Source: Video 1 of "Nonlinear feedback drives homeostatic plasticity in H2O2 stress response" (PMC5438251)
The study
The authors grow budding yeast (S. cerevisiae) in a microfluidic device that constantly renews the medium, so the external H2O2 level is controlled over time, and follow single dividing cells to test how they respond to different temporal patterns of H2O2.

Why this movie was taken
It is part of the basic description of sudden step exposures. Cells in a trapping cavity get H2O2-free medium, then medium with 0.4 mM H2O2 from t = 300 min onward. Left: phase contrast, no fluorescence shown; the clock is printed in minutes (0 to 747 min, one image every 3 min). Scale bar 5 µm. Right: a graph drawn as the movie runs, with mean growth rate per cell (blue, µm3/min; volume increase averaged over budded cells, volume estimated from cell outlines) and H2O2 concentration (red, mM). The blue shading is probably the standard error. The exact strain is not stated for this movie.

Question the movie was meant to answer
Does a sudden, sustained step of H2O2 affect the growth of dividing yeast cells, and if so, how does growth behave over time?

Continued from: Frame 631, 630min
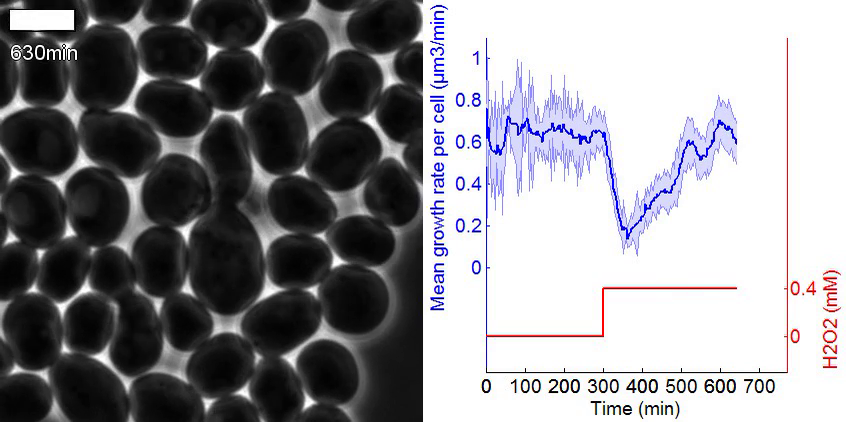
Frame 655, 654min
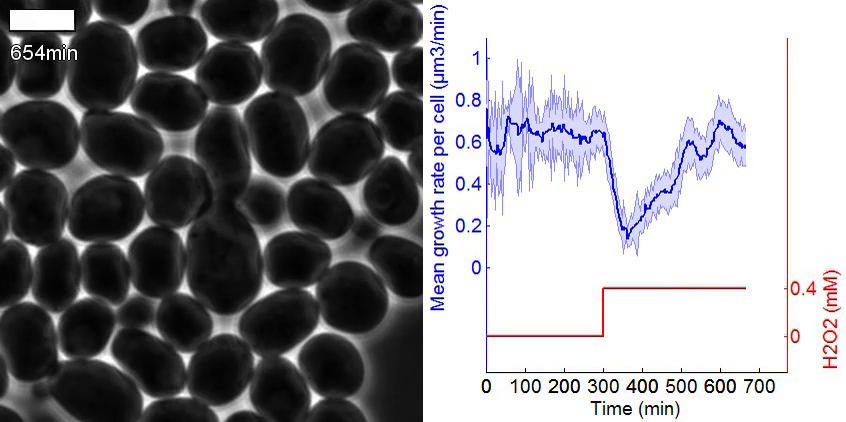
The lineage is entering another round of budding under unchanged 0.4 mM H2O2, while mean growth eases only from about 0.60 to 0.58 µm³/min and then flattens. That fits an average diluted by newly budded cells better than failing peroxide defences, though the curve alone cannot prove it.

The outgrowth beside the largest central cell's neck swells from a faint stub to a bud nearly 3 µm across, its parent still unclear. Two more buds emerge at about 645 min, one between the right-hand oval cells and one between two cells at the lower left.

The tapered left-hand cell and its bud probably complete septation, because the cell swings away abruptly between 651 and 654 min. Since that bud appeared near 585 min, its budded phase lasted at most about 70 minutes, close to the earlier pair's roughly 80. The movement exposes a small bud that had overlapped the junction. It is probably the tapered cell's next bud, but its attachment is not visible.

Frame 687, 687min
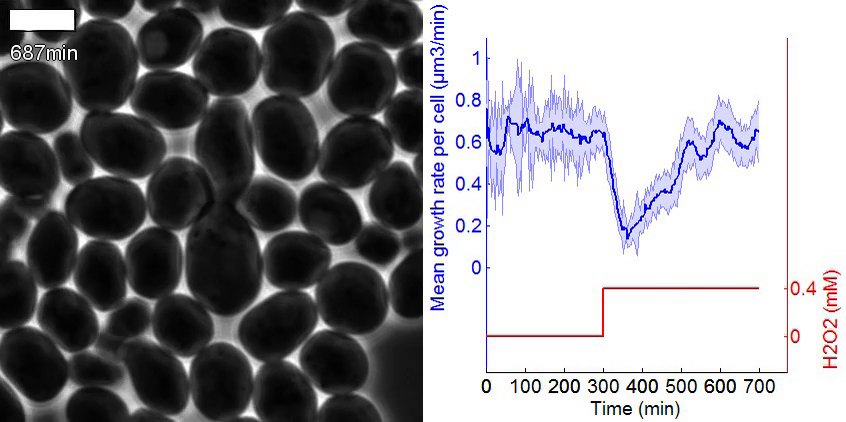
The lineage's growth per budded cell rebounds from about 0.58 to 0.66 µm³/min under unchanged 0.4 mM H2O2, back within the unstressed range. This supports the earlier reading that newly started buds diluted the average and weakens failing defences as the cause. The previous buds are now expanding quickly: the one between the right-hand oval cells goes from under 2 to about 3 µm across, and the one beside the largest central cell's neck reaches about 4 µm.

More cells have probably passed Start. A faint bud appears by 660 min in the gap among the left-hand cells and reaches about 4 µm long but only 2.5 µm wide, probably shaped by its neighbours. Another grows at the left edge, and small buds crowd the lower-left cells; their parents are unclear.

Over 100 minutes after budding began, the largest central cell and its elongated bud are still joined through a broad neck, roughly 2 µm wide, with no boundary visible across it, whereas the lower-left pair pinched apart within about 80 minutes. This cell is thus probably delayed in mitosis or cytokinesis, though overlap of the two bodies could hide a septum. No third growth peak is clear yet, so the roughly 80-minute rhythm I suggested remains unproven.

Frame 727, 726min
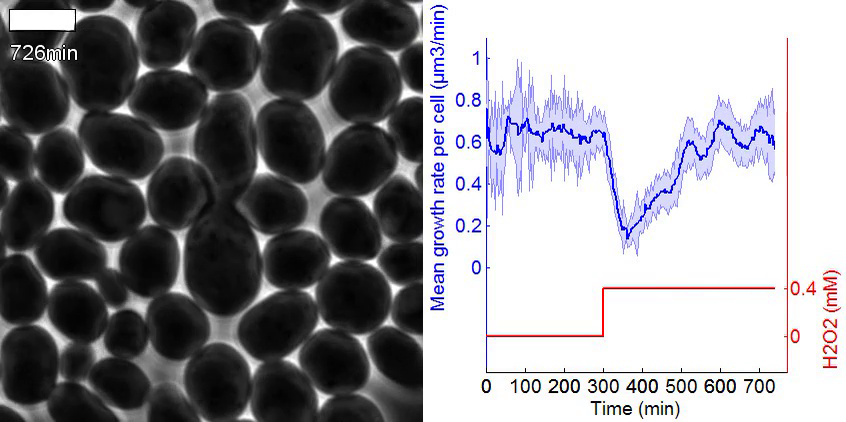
The lineage still turns biosynthesis into new daughters after seven hours at 0.4 mM H2O2. Mean growth holds near 0.67 µm³/min until about 705 min, then eases to about 0.6, giving a third growth maximum. It follows the second by roughly 100 minutes, so cell-cycle synchrony is probably fading and the strict 80-minute rhythm I suggested looks too regular. The spread also widens, which fits cells at increasingly mixed bud stages; with buds still growing, renewed inhibition is less likely.

A faint bud emerges by 711 min among the lower-left cells and lengthens to about 3 µm by 726 min. When the elongated cell above it swings sideways after 720 min, the bud stays at that cell's end, so this is probably its parent. Nearby, an older bud rounds up, and another new one appears by 711 min.

The bud beside the largest central cell's neck reaches about 5 µm. That cell and its own elongated daughter remain joined through the same broad neck nearly 150 minutes after budding began, about twice the budded phase of the left-hand pairs. Packing alone would not keep the neck so wide, so mitosis or cytokinesis is probably delayed in this one cell while its neighbours keep dividing.

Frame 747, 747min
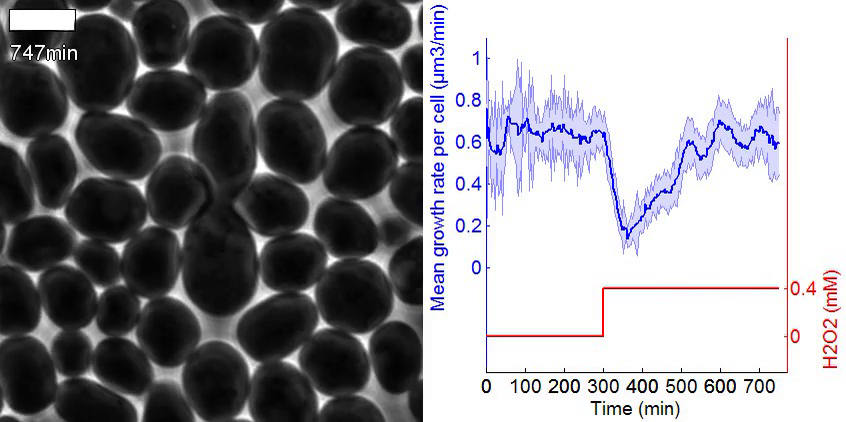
The lineage ends the movie adapted: more than seven hours into constant 0.4 mM H2O2, mean growth per budded cell holds near 0.6 µm³/min, at the lower end of its unstressed range. The eased rate levels off rather than falling further, which again argues against failing defences.

Biosynthesis is still going into daughters. The elongated lower-left cell turns and shifts outward around 729–735 min, and its bud stays at its end, with a neck visible by about 741 min. This confirms the parentage I inferred. The bud mainly widens, from about 2 to 2.5–3 µm, as space opens; another nearby bud also swells. A faint outgrowth beside a right-hand oval cell by 747 min may be a new bud.

Overall, the step strongly but transiently inhibited growth. Induced scavenging, probably through Yap1 targets, best explains recovery under constant peroxide, but the movie measures no molecules. The average also covers only budded cells, so it could miss lingering delays in G1.

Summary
Budding yeast grow largely by delivering new membrane and wall into buds, so volume growth reads out biosynthesis. Before the step, one pair multiplied to about nineteen cells and buds by 288 min, at a steady 0.6–0.65 µm³/min per budded cell. After 0.4 mM H2O2 arrived at 300 min, growth fell to about 0.15 by 360 min. Three buds that had just emerged stalled and few new ones appeared, but no lysis was visible. Peroxide influx probably exceeded scavenging, slowing translation and glycolysis.

Growth then recovered under unchanged peroxide: about 0.31 at 420 min, 0.37 near 450–468 min and 0.6 by about 515 min, as stalled buds restarted and many cells budded together. It then fluctuated between about 0.5 and 0.7, ending near 0.6 at 747 min while buds still enlarged. From other work, Yap1-induced peroxiredoxins, thioredoxin and catalase, supplied with NADPH, are the likely means of adaptation. This movie measures none of them, but a companion movie of the same step shows Yap1-GFP concentrating in nuclei within about 20 minutes and returning to its pre-step nuclear ratio by about 430–460 min, while growth here was recovering.

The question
Yes: a sudden, sustained step strongly but transiently slows growth. The movie answers this clearly for mean growth. The curve is flat to 300 min, loses about three-quarters of its height by 360 min and is half recovered at 420 min. It has returned to about baseline by 515 min and stays near it, with dips, to 747 min. The 552, 615 and 747 min frames show crowded, intact, proliferating cells. Recovery depends on dose: in a companion movie at 0.6 mM, growth falls to zero and stays there.

It answers only partly for cell cycle and cause. The average covers budded cells only, so it misses G1 delays and hides cells that behave differently. There is no parallel unstressed control and no molecular reporter, so the adaptation mechanism is inferred.

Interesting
1. Growth rises and dips after recovery, peaking near 515, 597 and 700 min. Stress may have partly synchronised the lineage, which then drifted apart. Confidence is low: there are three peaks within a wide spread, and the lineage in the 0.6 mM companion movie shows swings of about 0.1 µm³/min, roughly 90 min apart, before any peroxide. Whi5 or septin reporters in many cavities would test it.

2. The largest central cell was a bud at the step. It grows from roughly 50 µm³ at 350 min to 150 µm³ without a visible bud, then buds near 579 min. Its elongated daughter is still joined by a broad neck at 747 min, about 170 min later, whereas other pairs separate in 70–80 min. Similar enlarged cells are marked as prolonged cell cycle arrest in a companion movie at 0.5 mM. Growth recovery and cell cycle recovery can therefore come apart. I am confident of the enlargement and late budding; a DNA damage or morphogenesis checkpoint is a guess. Whi5, nuclear, Rad52 and septin markers would decide.

3. Three buds that emerged at about 320–335 min barely enlarge, then resume, one at about 430 min and the others by about 500 min, whereas another of similar age keeps growing. Bud growth can therefore pause reversibly; I am confident of that. The difference may reflect antioxidant capacity or cycle stage, testable with a peroxide sensor, Yap1-GFP and an actin marker in the same cells.

